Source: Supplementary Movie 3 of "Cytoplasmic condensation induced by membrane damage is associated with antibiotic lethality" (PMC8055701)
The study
The authors film single Escherichia coli cells during treatment with bactericidal antibiotics of three classes (aminoglycosides, fluoroquinolones and β-lactams) to ask how cells respond after the drug has hit its primary target.

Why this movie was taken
It is part of the basic description of cell morphology under different drugs and doses. Wild-type E. coli MG1655, loaded in log phase, are held in a microfluidic chip in LB medium and treated with ciprofloxacin, a fluoroquinolone that perturbs DNA replication, at 100× the minimum inhibitory concentration (working MIC 0.1 µg/mL). A companion movie uses 10×. Single panel, phase contrast, with no fluorescent marker; intact cells look dark on a grey background. The paper does not identify the regularly spaced round features or the horizontal edge. The printed clock (hours:minutes:seconds) runs from 00:00:00 to 21:50:00 over 132 frames, about 10 min apart. Scale bar 10 µm.

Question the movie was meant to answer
Do the shape, size and phase-contrast appearance of the cells change during prolonged exposure to a very high dose of ciprofloxacin, and if so how, when and in which cells?

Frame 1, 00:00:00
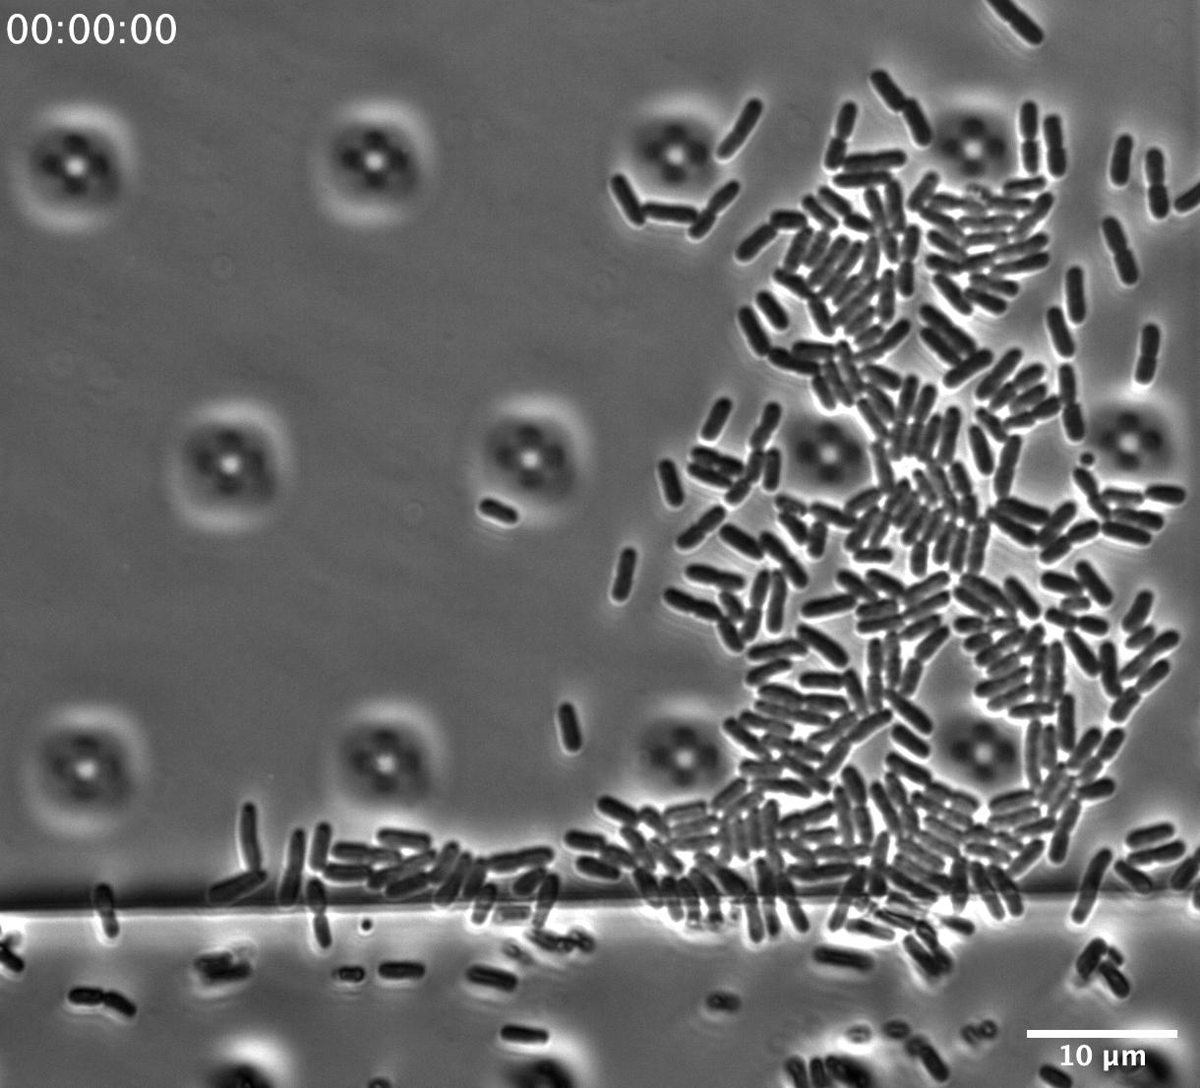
These are log-phase *Escherichia coli*, rod-shaped cells whose peptidoglycan wall holds their form against turgor while they elongate, replicate and segregate the chromosome, and divide at midcell through the FtsZ ring. The population still looks like a growing culture: most cells are smooth rods about 2.5-4 µm long, several are constricted at the middle or lie as end-to-end pairs, and side-by-side packing in a crowded single layer fits recent growth or loading. Phase contrast reports dry mass, mainly protein and nucleic acid, and nearly all the cells are evenly dark, so their envelopes are retaining dense cytoplasm. The paler look of the most tightly packed cells is probably optical crowding. A few pale or misshapen bodies near and beyond the edge may be already damaged cells or debris.

Ciprofloxacin traps gyrase and topoisomerase IV on cut DNA. In other work, the resulting breaks induce the SOS response, whose SulA protein blocks FtsZ, so cells that keep synthesising wall grow into filaments. At 100× MIC (10 µg/mL), damage may instead shut down the synthesis needed to elongate. The movie therefore tests whether cells lengthen, stall, lose contents or lyse. No drug effect is evident yet, and a single frame cannot show whether growth continues.

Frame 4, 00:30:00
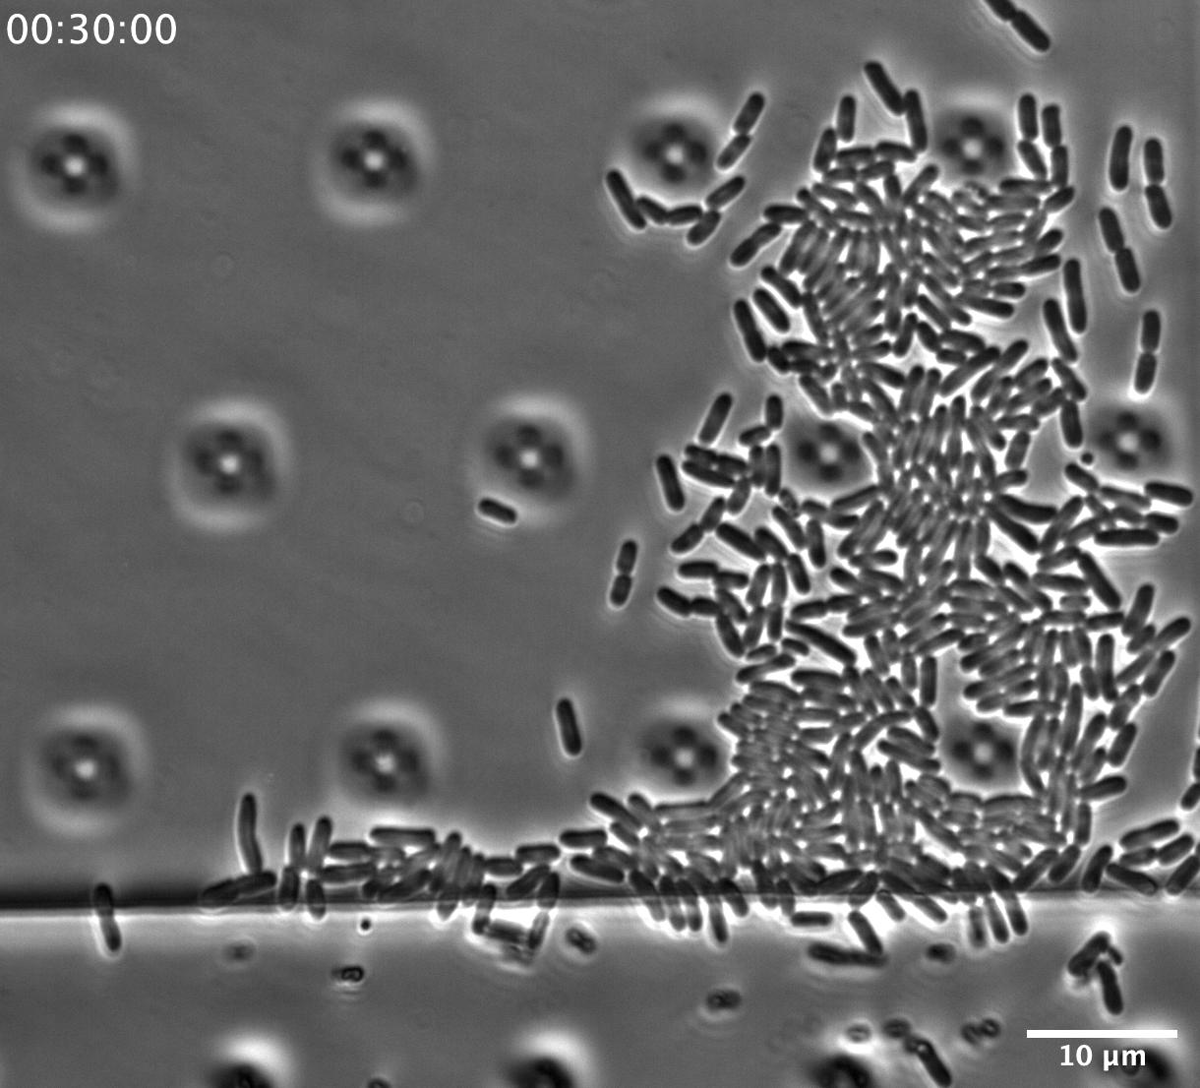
The cells keep growing and finishing divisions during early exposure, but growth slows. Several loose rods lengthen by roughly 10-30% and become deeply constricted or separated pairs, gaining about 6-13% in the first ten minutes and only about 2-5% in the last ten, whereas a short loner does not lengthen at all. Unperturbed *E. coli* in warm LB can double in 20-30 minutes, so growth already looks restrained, though it has not stopped. The packed layer tightens as its growing cells fill the gaps.

Cells that had already segregated their chromosomes and assembled the FtsZ ring can probably finish division before SulA accumulates. The slowing fits DNA damage shutting down synthesis at this dose, though crowding could contribute within the layer, and the frames do not show when the drug arrived. No filaments have formed. Paling follows packing while loose cells remain dark, so it is not evidence of content loss. Rods missing beyond the edge were probably carried away by flow; no lysis is visible.

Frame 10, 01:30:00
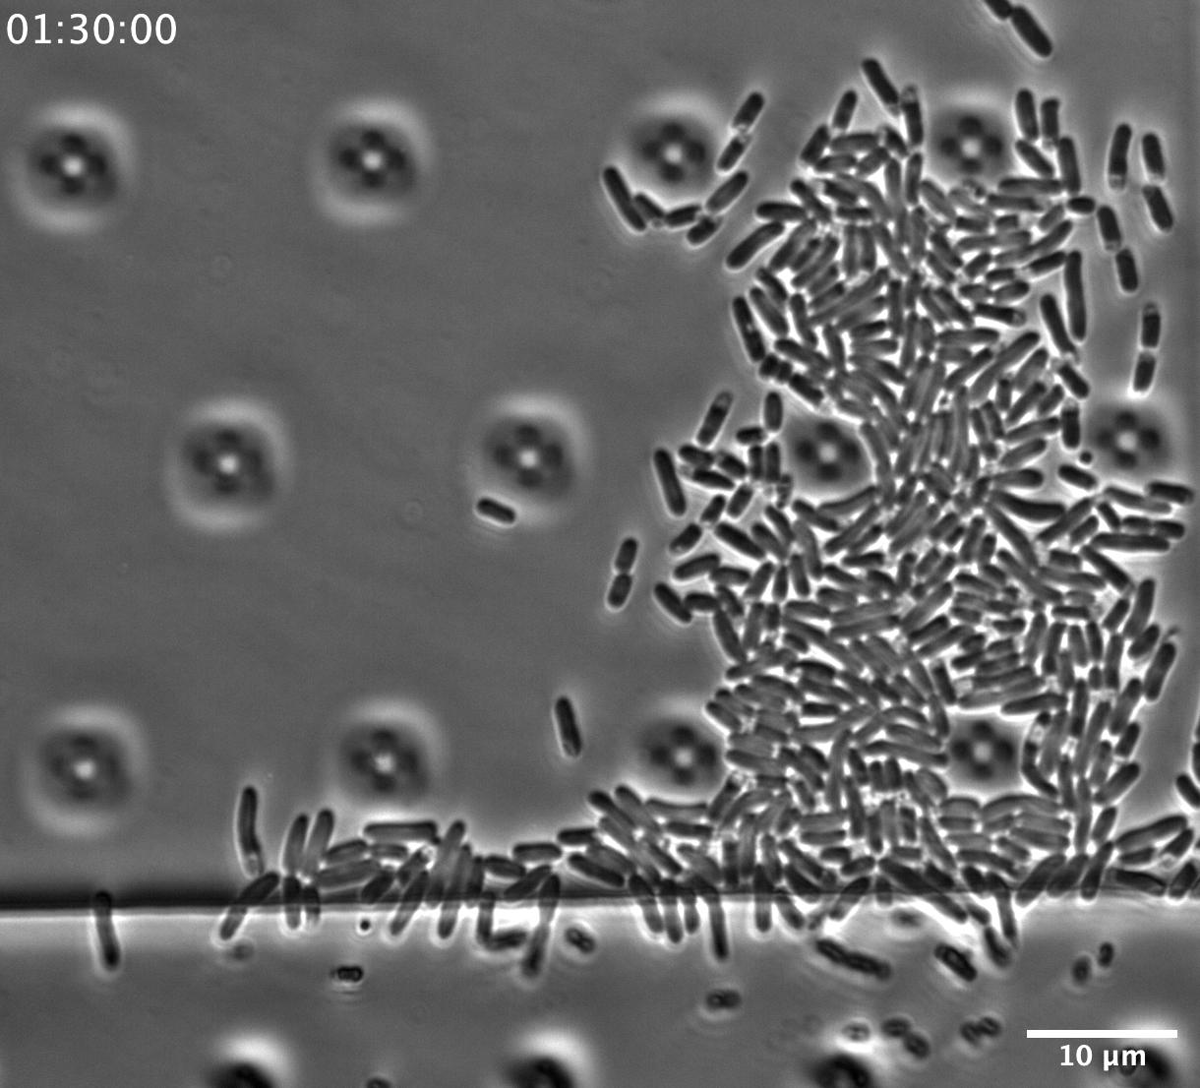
The cells go on elongating slowly until about 01:00-01:10, and then elongation halts in most of them just as many begin to lose their even, dense interior. Loose rods and the isolated pair gain a further 6-12% after 00:30, and the gaps in the packed layer keep closing until about 01:00. One rod at the layer's near flank is still lengthening, slowly, at 01:30. None becomes a filament, so at this dose something limits wall growth as well as division, perhaps a broad shutdown of synthesis.

From about 01:00-01:10, and more clearly by 01:20-01:30, pale patches open inside rods, mostly at or near one pole and sometimes as a band across the cell. On the far flank the dense part of one rod shortens by about a quarter within 20 minutes. Isolated pairs show it as well as packed cells, so crowding cannot explain it. The rod outline persists, so the wall is probably intact while the cytoplasm shrinks away from it, as in plasmolysis. Fluid loss through a damaged inner membrane could do this, but phase contrast cannot identify the membrane or the leak. Neighbours at the same dose stay evenly dark, so timing varies from cell to cell.

Bright gaps reopen between packed rods as they retract, and granular specks appear in some of them, possibly shed material. Wholesale lysis is not evident.

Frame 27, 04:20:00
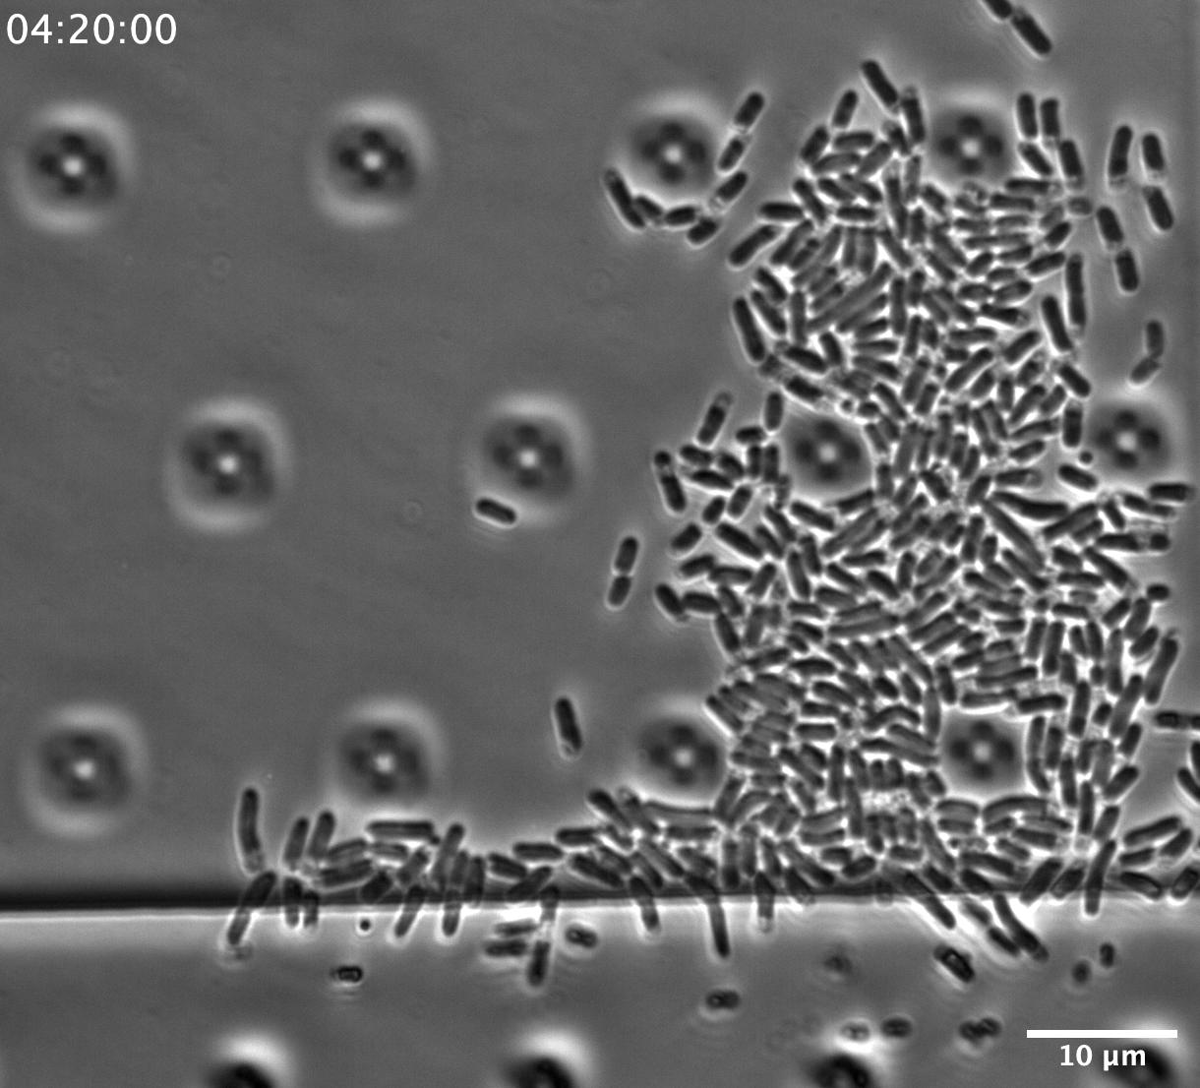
The arrested cells are now losing volume, yet the loss proves reversible in a few of them. Across the packed layer, rods that touched along their sides become shorter, darker bodies with bright gaps between them, mostly by about 02:30-03:00 and with little further change by 04:20. The layer keeps its outline, so the space probably comes from cytoplasm retracting from the wall or from lost turgor rather than from cells leaving, though some packed rods may also have separated. The darkening as crowding eases supports the earlier view that the layer's paleness was optical.

Pale polar or mid-cell zones persist in many loose cells, but not in all. A rod curved around the layer's lower round feature, cut by pale bands until at least 02:20, is dense from end to end again by 03:00. A far-flank pair refills its pale zones over the same interval, then shrinks and fades to grey between 03:40 and 04:20. Cytoplasm can therefore re-expand into space it had left, which needs water to enter, either because the membrane still holds solutes or because it has begun to let them through. The pair's later fading favours damage over recovery, but phase contrast cannot separate them.

Granular bright material collects between packed cells, probably leaked contents or remnants of a few broken cells. Most cells keep dense interiors, so death here, if it has occurred, does not require bursting.

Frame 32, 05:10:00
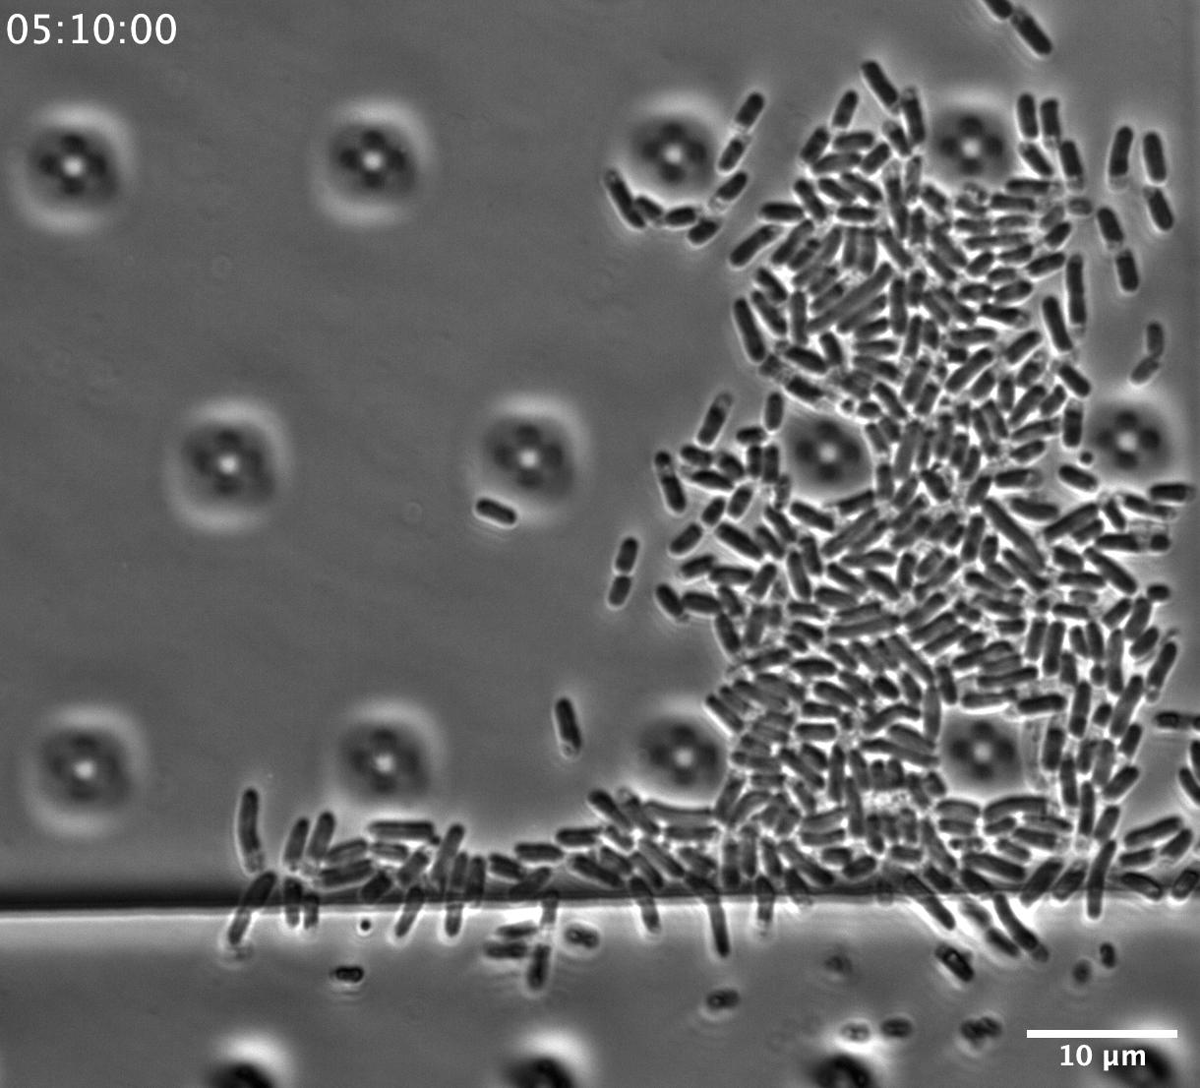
Most of the population is arrested: across these 50 minutes most loose rods and pairs keep their length and dark interiors, and the spacing won in the layer's earlier shrinkage barely changes. No cell visibly grows beyond its old outline or divides.

A few cells break this stasis in opposite directions. On the far flank, two rods that had a pale end at 04:20 are filled again by about 04:40-04:50, while a long rod inside the layer has drawn its dense body back from one end by 05:10. The most abrupt change is in the rod curved along the lower round feature, which had shown pale bands and then refilled. It stays dark through 05:00 and by 05:10 is a pale, granular remnant, while the rod beside it remains dense. Losing most dry mass within one 10-minute interval fits envelope rupture and lysis, unlike the partial, persistent paling seen earlier; detachment is less likely because a faint remnant stays in place.

Refilling earlier did not mean lasting recovery for this cell. Its membrane or wall was probably already weakened, and pressure from re-entering water is one possible cause, but phase contrast cannot identify the trigger. Bursting is thus possible at this dose, but late and rare so far.

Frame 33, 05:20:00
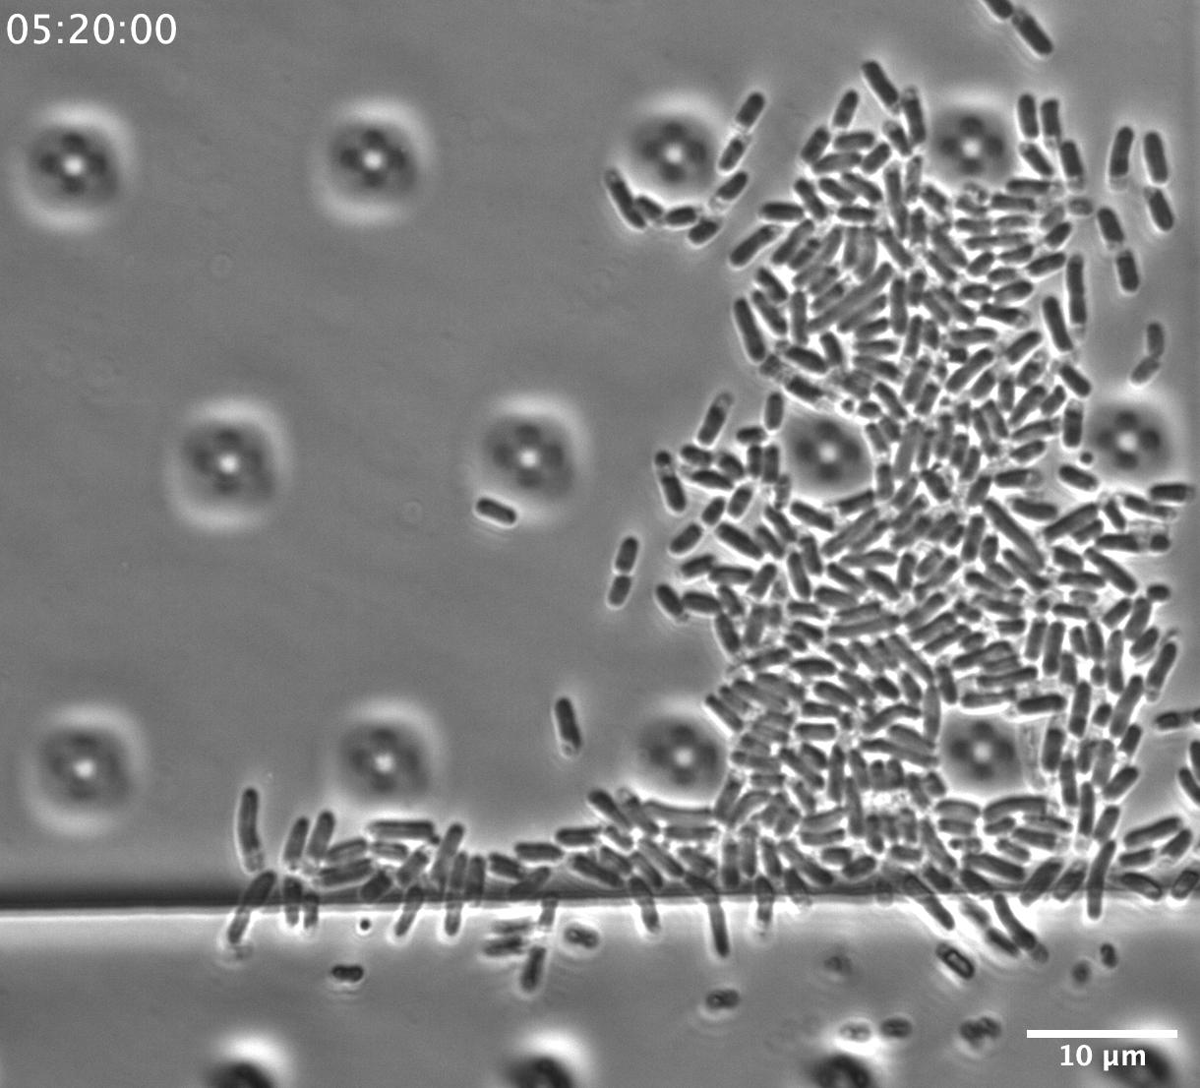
The population stays arrested over these ten minutes. Isolated rods and pairs keep their length and dense interiors, the lone rod with the pale pole neither loses more content nor refills, and the gaps between packed cells stay the same width. No cell elongates, divides or clearly empties, so the lysis seen by 05:10 has not been followed by a visible burst among its neighbours. This fits failure of a single damaged cell better than a shared trigger such as an osmotic shift, although ten minutes is a short test.

The dark cells are therefore retaining most of their dry mass, probably as inactive cells whose walls still hold the rod shape. Phase contrast cannot tell whether they are dead or still metabolising. The whole field, empty background included, brightens in one step at 05:20, so the greyer look of every cell is an imaging change and not loss of contents.

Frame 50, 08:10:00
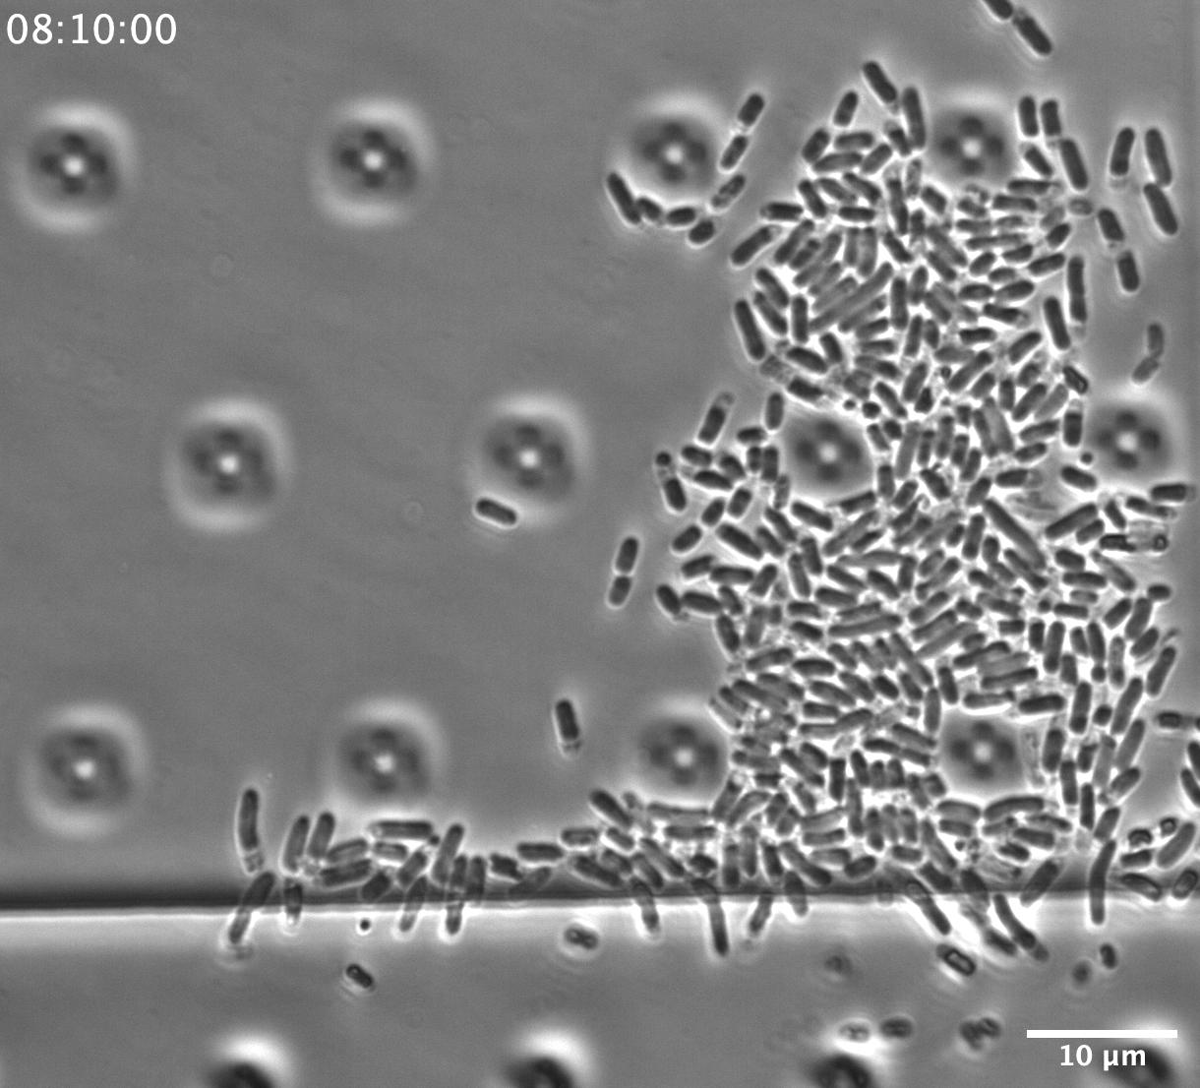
Most cells stay arrested for nearly three more hours, but several retracted cells now refill, while others burst or break up. On the far flank, one rod of a pair draws its cytoplasm in from about 2.5 to 2 µm, with a bright centre, and by 06:50 fills its outline again, reaching about 3 µm. A neighbour repeats this between about 06:50 and 07:30, and the rod at the layer's tip shrinks to about 2.2 µm by 07:20 and fills some 4.2 µm by 08:10. These lengths are close to those the cells had before they retracted, so the cytoplasm is probably re-expanding inside an old wall rather than the cell growing. Tightest retraction just before refilling suggests a sudden change in the membrane, perhaps one that lets solutes and water enter, but the frames cannot show it.

Other cells fail. A long dense rod in the layer, already drawn back from one end, becomes a smear by 05:30, which fits lysis. Near the horizontal edge, a rod still dense at 07:40 is broken into dark caps and bright gaps by 08:10, and another beside a round feature turns hollow with a dark outline. The lone rod with the pale pole retracts further, its dense body shortening from about 3.2 to 2.6 µm.

Many other rods keep their length and density, and none divides or filaments. The staggered timing points to each cell's own envelope damage. Loose cells missing beyond the edge were probably swept away.

